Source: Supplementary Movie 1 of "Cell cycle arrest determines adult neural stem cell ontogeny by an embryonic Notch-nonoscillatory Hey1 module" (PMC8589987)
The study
The authors ask how slowly dividing embryonic neural progenitors become adult neural stem cells, and compare genes acting downstream of Notch, including Hes5 and Hey1, in these progenitors.

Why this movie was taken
It follows the activity of the mouse Hes5 promoter in living cells; a companion movie does the same for the Hey1 promoter. Neural progenitors cultured from the embryonic mouse ganglionic eminence (E11.5) were electroporated with a Hes5 promoter reporter driving a short-lived (ubiquitinated) firefly luciferase with a nuclear localisation signal, plus vectors for NICD1 (active Notch1) and mCherry (marks transfected cells). Luciferin is in the medium. Grey-scale signal is luciferase light, meant to follow recent promoter activity. The label "pHes5" names the reporter. A yellow-framed inset sits at top left; the paper does not explain it, but it may be an enlarged view of one cell. No clock or scale bar is printed, and the frame interval is not stated.

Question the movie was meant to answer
How does Hes5 promoter activity behave over time in individual neural progenitors?

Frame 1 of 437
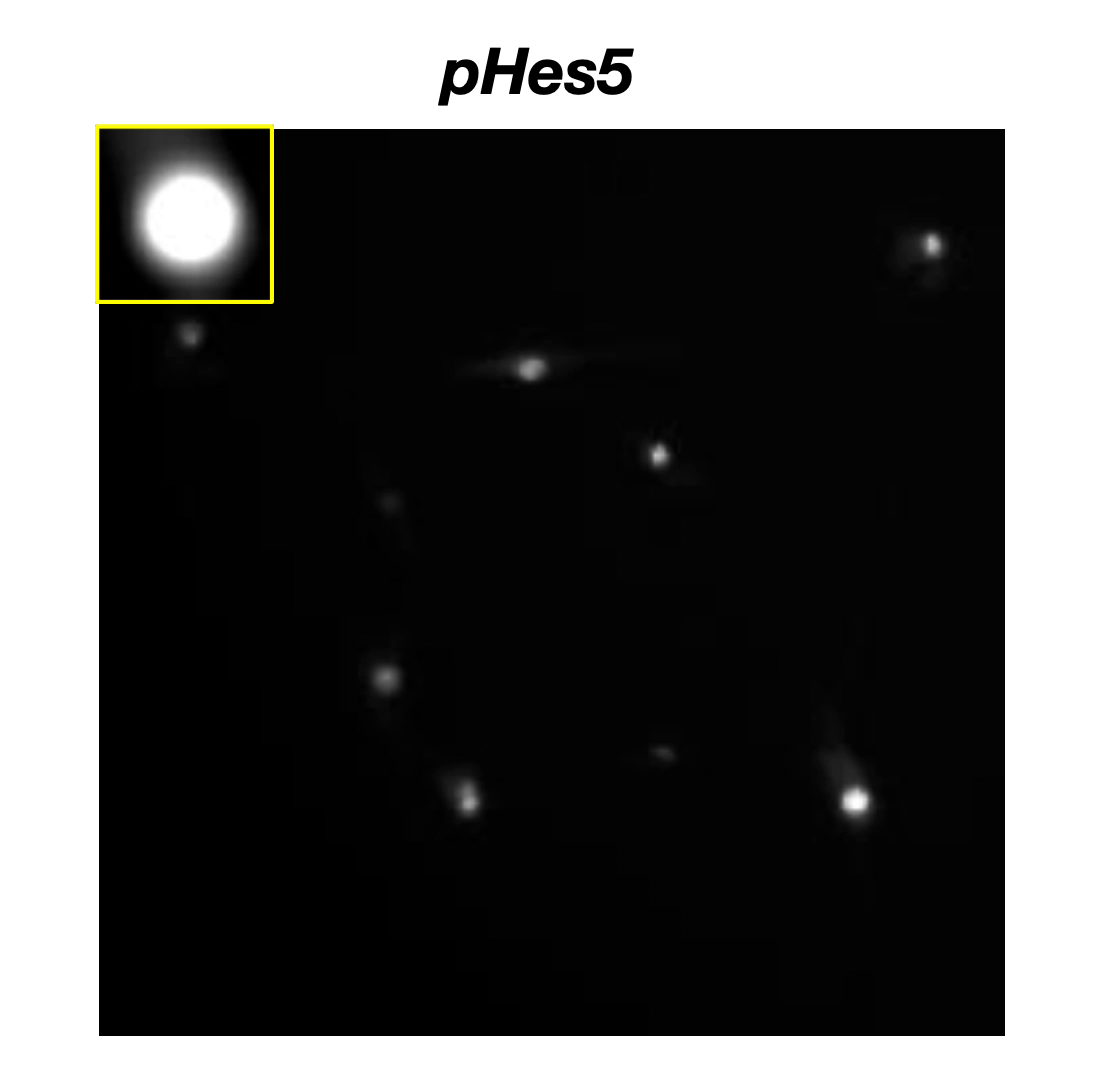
These are neural progenitors from the embryonic ganglionic eminence, grown as dispersed cells and made to carry active Notch1. NICD1 normally is cut free when a neighbour's ligand engages Notch; it enters the nucleus, joins RBPJ and Mastermind, and switches on Hes5. Hes5 protein represses proneural genes, keeping the cell a progenitor, and can also repress its own promoter. In other work, this delayed feedback, with unstable mRNA and protein, lets HES5 oscillate: in mouse spinal cord the mean period is 3.3 hours, although only about 41% of cells oscillate detectably and the rest fluctuate aperiodically (PMC6597611). Because NICD1 is supplied here by plasmid, the cells depend less on their neighbours for Notch input, so the experiment asks what the promoter itself does under imposed Notch activity. The ubiquitinated luciferase is destroyed quickly, so its light should fall soon after transcription slows.

At the start, about nine cells already have detectable Hes5 promoter activity, but at very different levels, from barely visible to intense. Their light is concentrated in compact spots, as expected of a nuclear reporter, while faint extensions from a few suggest some luciferase in elongated processes. The differences could reflect promoter phase, but also plasmid dose; one frame cannot separate them. The inset, probably one enlarged cell, is saturated, so its peak level cannot be judged.

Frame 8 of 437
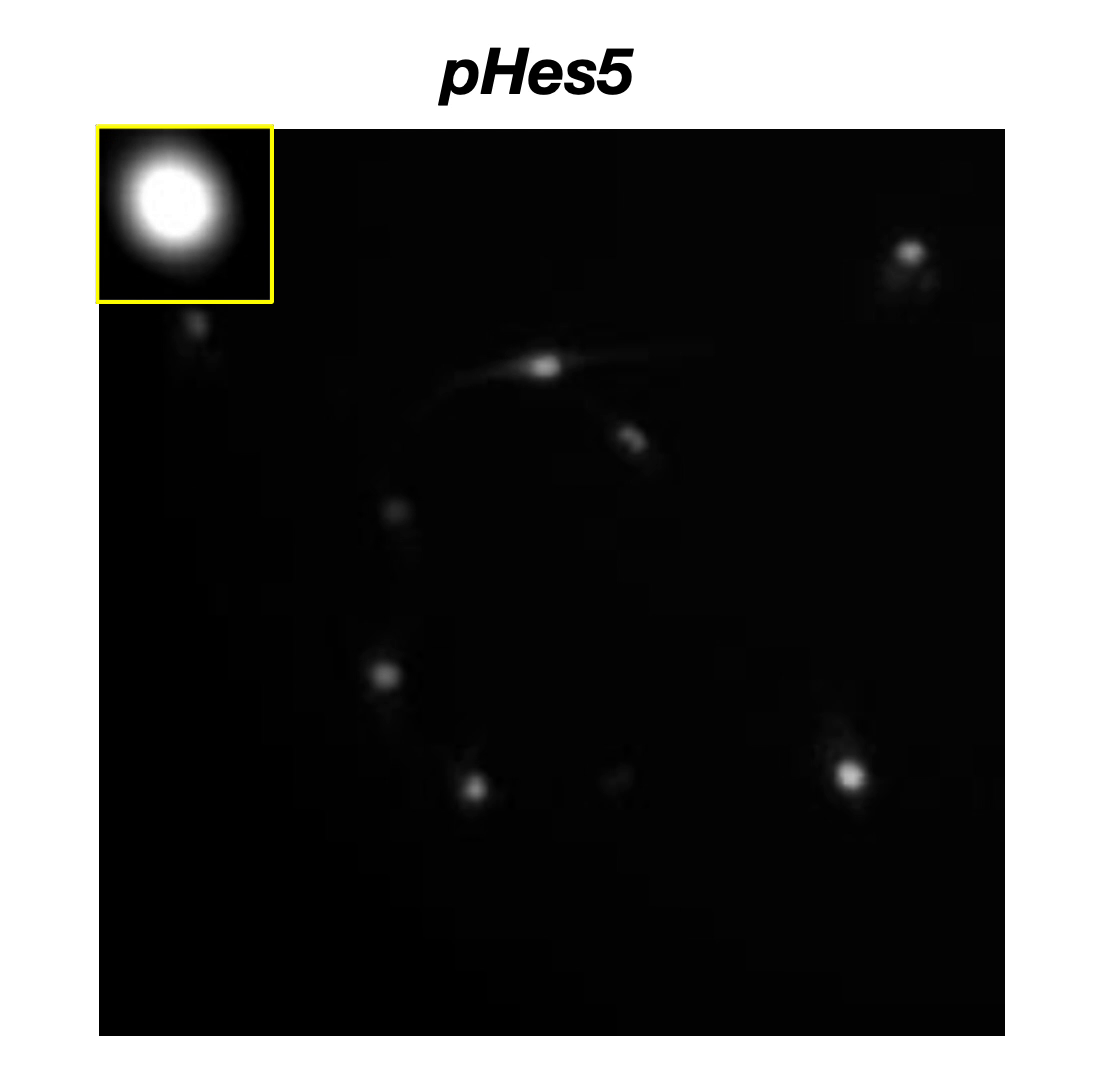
The progenitors keep their Hes5 promoters active while they move, and there is no shared switch on or off. Output drifts differently from cell to cell: the most intense cell and the central cell dim modestly, the weak cell near the bottom loses about 40% of its light as it migrates toward the bottom-left cell, and the faint mid-left cell becomes slightly clearer. With a short-lived luciferase, these falls could mean slowing transcription, perhaps through Hes5 feedback. They are still too small and brief to call oscillation, and a cell shifting out of focus would also dim.

The most intense cell's body moves toward its faint process, as in nuclear translocation behind a leading process. The bipolar cell's curved process can now be traced farther, through extension, soma displacement or more luciferase within it. The central cell intermittently looks two-lobed but does not separate, so this is not evidence of division.

The inset probably enlarges the most intense cell, since its initial halo matches that cell's process; its shrinking saturated core fits the modest dimming.

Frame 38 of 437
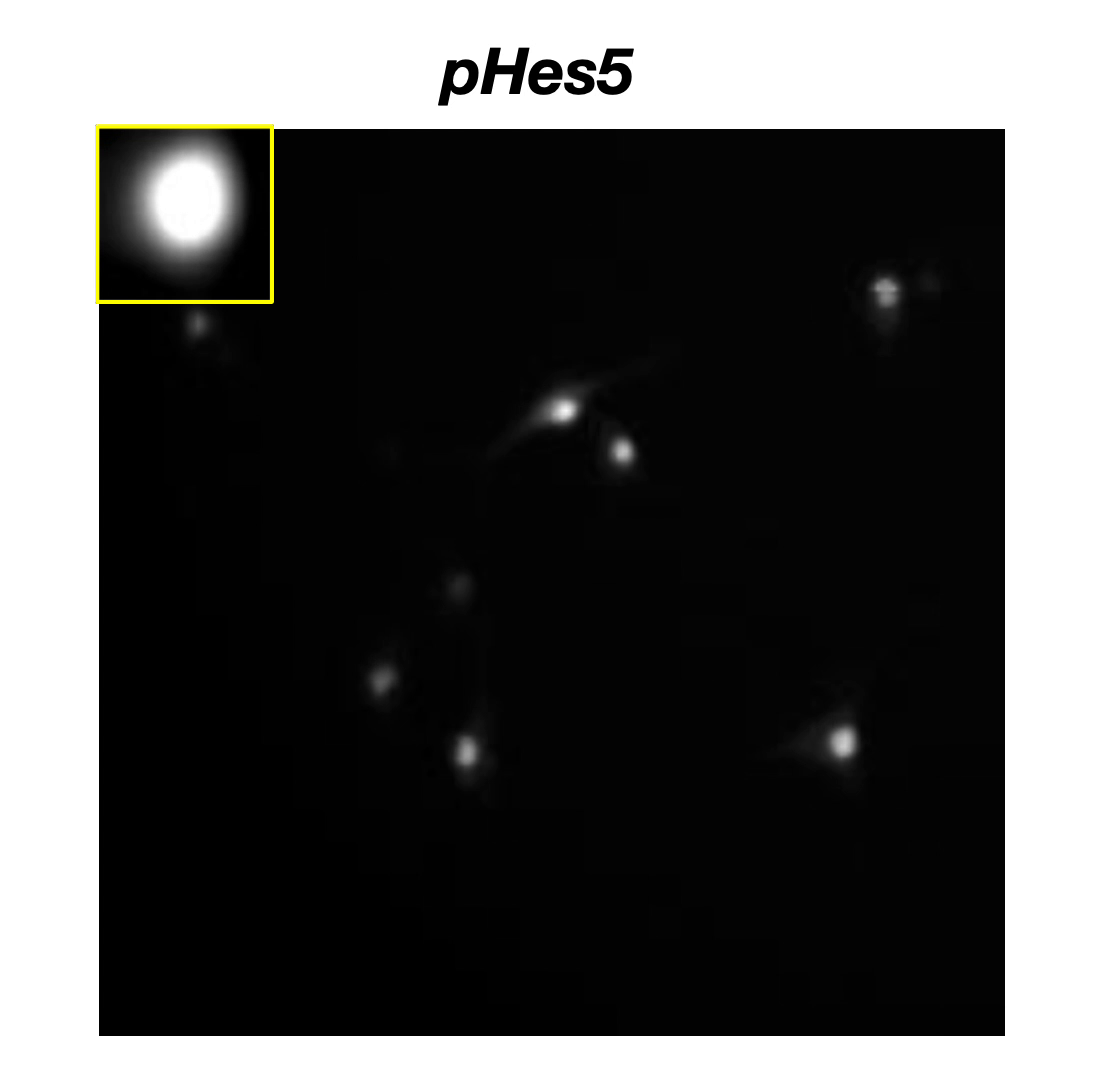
The Hes5 promoter in the most intense progenitor has now gone through a dip and recovery: its light falls by about half from the start to a low around frames 18 to 21, then climbs to a high near frames 35 to 37. A rapidly destroyed luciferase can show such a dip if transcription slows and restarts, as expected if Hes5 protein represses its promoter and then decays. One dip does not establish a rhythm, and its duration is unknown without the frame interval.

The bottom-left progenitor dips and recovers almost in step, but the central cell and its bipolar neighbour brighten while these two fall, and the left cell stays low while they recover. That argues against a field-wide luciferin or detection change and for cell-by-cell control; because several bright cells rise together after about frame 20, some shared influence is not excluded. The weak bottom cell migrates up against the bottom-left cell by about frame 32, and its light is lost in that cell's glow.

The most intense cell's visible process changes from ahead of the soma to its side, matching the inset's new halo and strengthening that identification. The faint mid-left cell migrates toward the bottom-left cell. The upper-right cell now looks two-lobed, without clear division.

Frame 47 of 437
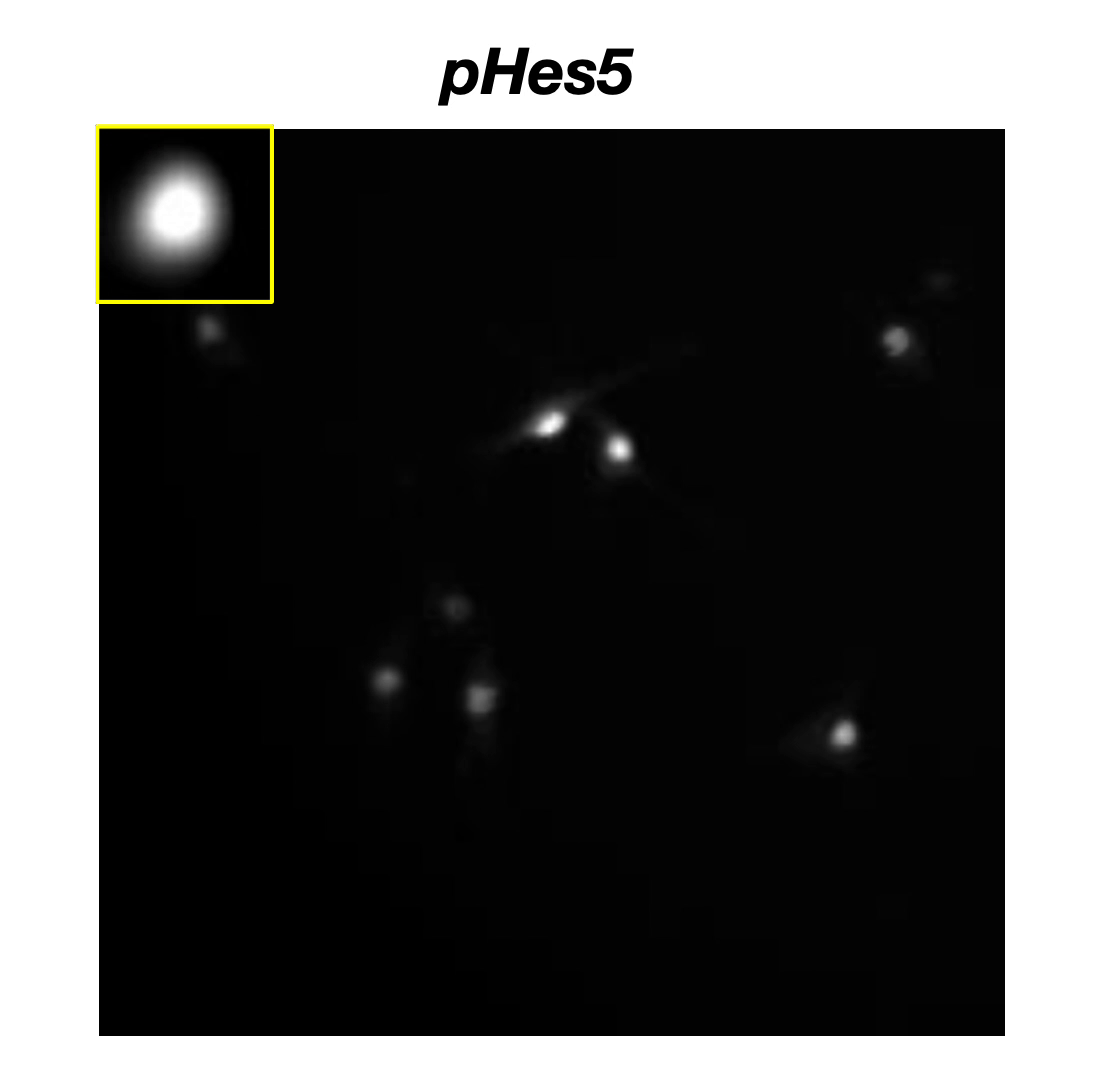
The most intense progenitor's Hes5 promoter output is falling again after its recovery: its spot dims and the inset's saturated core shrinks steadily. A dip, a rebound and a second decline are what delayed Hes5 self-repression could produce, although feedback itself is not shown, and one rebound is too little to establish a period. The central and bipolar progenitors meanwhile hold or brighten, further evidence that they are not following a shared, field-wide signal.

The bipolar cell's soma slides along one process, its light becoming more compact, while the central cell now reveals a faint process of its own. The upper-right progenitor and the lowest of the left-hand trio move quickly and dim, so changing focus could contribute to their lower signal. Each looks two-lobed while moving, with lobes stacked roughly along its path, then appears as a single body again. This argues against division; displacement during light collection is a likely explanation.

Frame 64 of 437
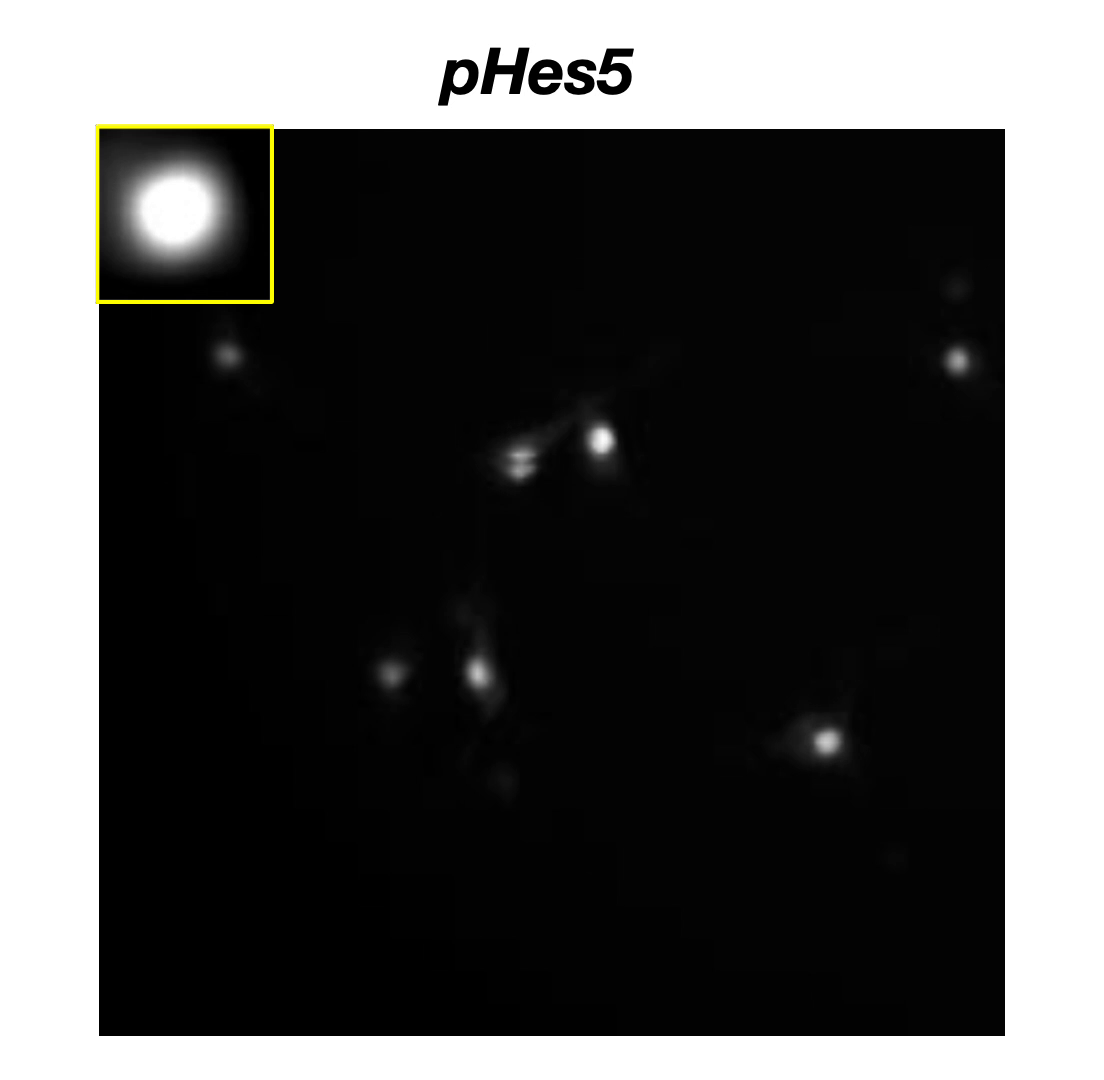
The Hes5 promoter in the inset-matched progenitor, the originally most intense cell at lower right, has entered a second recovery. Its light bottoms out around frames 50 to 53, then rises until the inset's saturated core is larger than at the start of this interval. With the earlier low near frames 18 to 21, the two troughs are roughly 32 frames apart. Repeated falls and rises strengthen the case for oscillation, probably through delayed Hes5 self-repression, though one interval between troughs cannot show regularity.

The bipolar progenitor dims as its soma moves away from its long process, while its central neighbour stays bright. Its soma shows side-by-side, then stacked lobes as its path turns, so displacement during light collection explains them better than division; some dimming may be spread light. The lowest of the left-hand trio brightens and elongates as the upper member fades, again showing unsynchronised output. A faint spot emerges just below the lowest member from about frame 50; it is probably the weak bottom cell that earlier migrated into that position, now clear of its neighbour's glow.

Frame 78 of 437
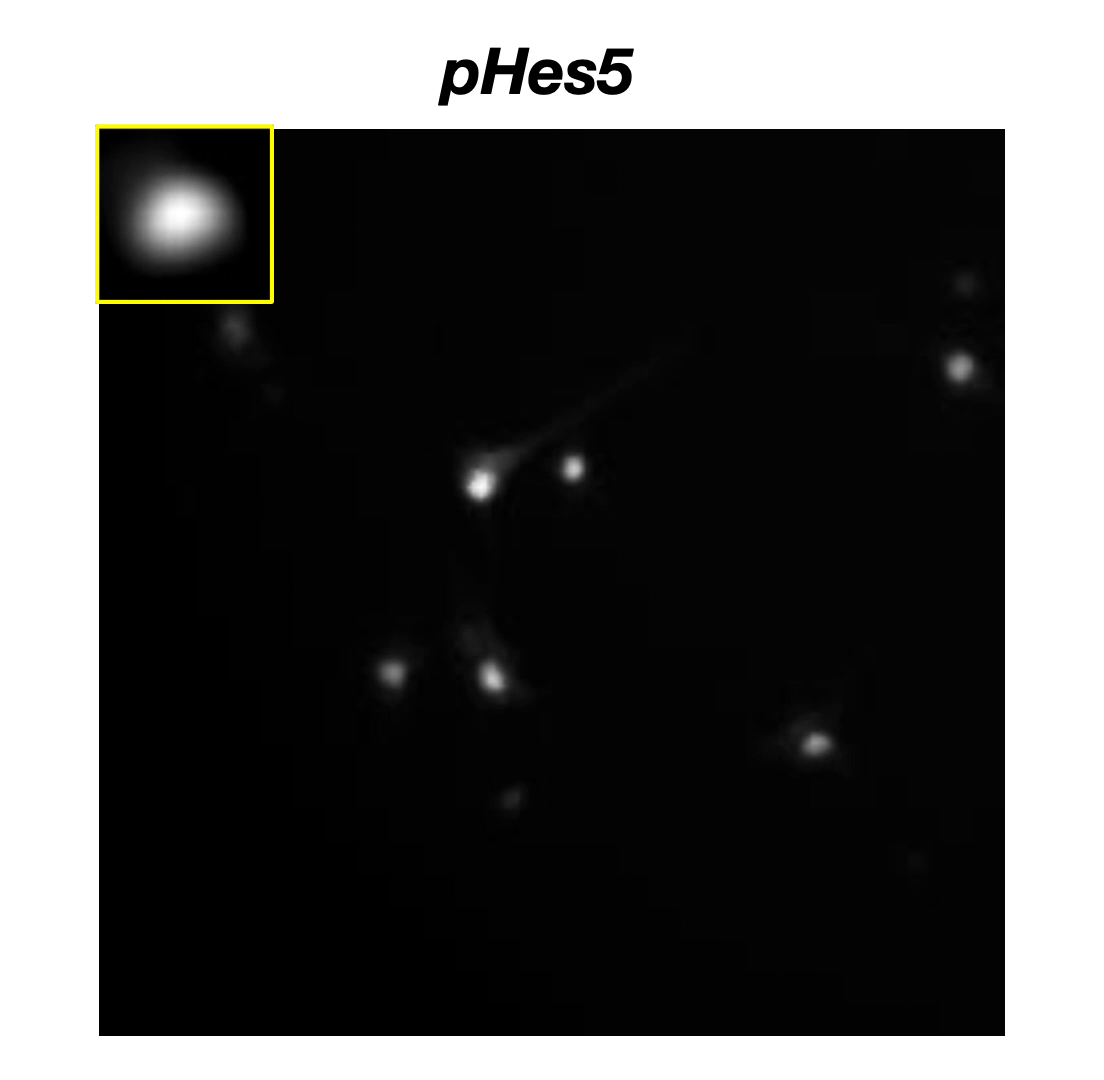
The inset-matched progenitor has passed its second rebound peak, and its Hes5 reporter output is falling for a third time. Its light stays high until about frame 69, then weakens, leaving almost no saturated core in the inset by frame 78. The cell and inset elongate in the same directions, further supporting the match. This renewed decline strengthens the case for pulsatile promoter activity, probably driven by Hes5 self-repression with rapid luciferase turnover, though soma reshaping or refocusing could modify the signal.

The bipolar progenitor brightens again as its soma becomes compact and moves farther from its long trailing process, so spread light probably contributed to its earlier dimming. Its central neighbour dims while staying compact, making spread light a weaker explanation there and reduced promoter output plausible. Their opposite trends again argue against a shared signal. The faint spot below the left-hand trio persists, sharpens and shifts, supporting a weakly expressing cell, while the upper-left cell fades.

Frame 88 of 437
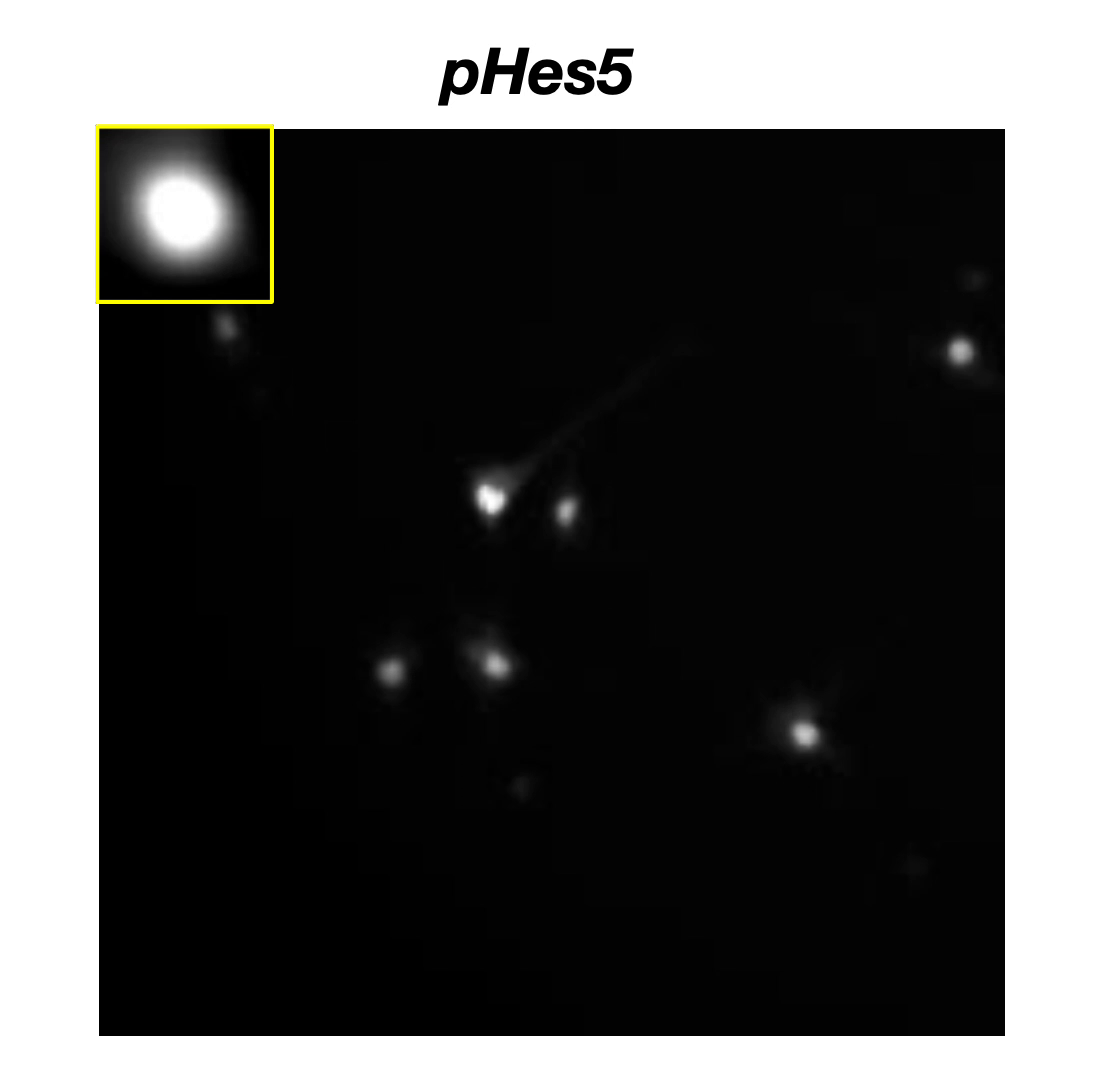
The inset-matched progenitor's Hes5 promoter has started a third recovery: its reporter light is lowest near frame 78, rises until about frame 83, then climbs faster until the inset regains a broad saturated core. This trough comes roughly 27 frames after the one at frames 50 to 53, compared with about 32 frames for the earlier interval. Repeated pulses at similar spacing fit delayed Hes5 self-repression, with transcriptional noise able to vary each cycle. Steady NICD1 supply could sustain them, though changes in soma shape or focus may alter their apparent height and timing.

The right-hand member of the lower trio passes its own shallow low near frame 82 and then recovers slightly, as its light spreads toward the fading upper member beside it; the two cells overlap, so part of that light may be its neighbour's. The faint cell below it weakens. The progenitor with the long process stays bright, while its compact neighbour remains at roughly half its earlier peak and moves downward. That neighbour is briefly two-lobed, and the process-bearing cell looks notched at the end, but neither separates, so division is not shown.

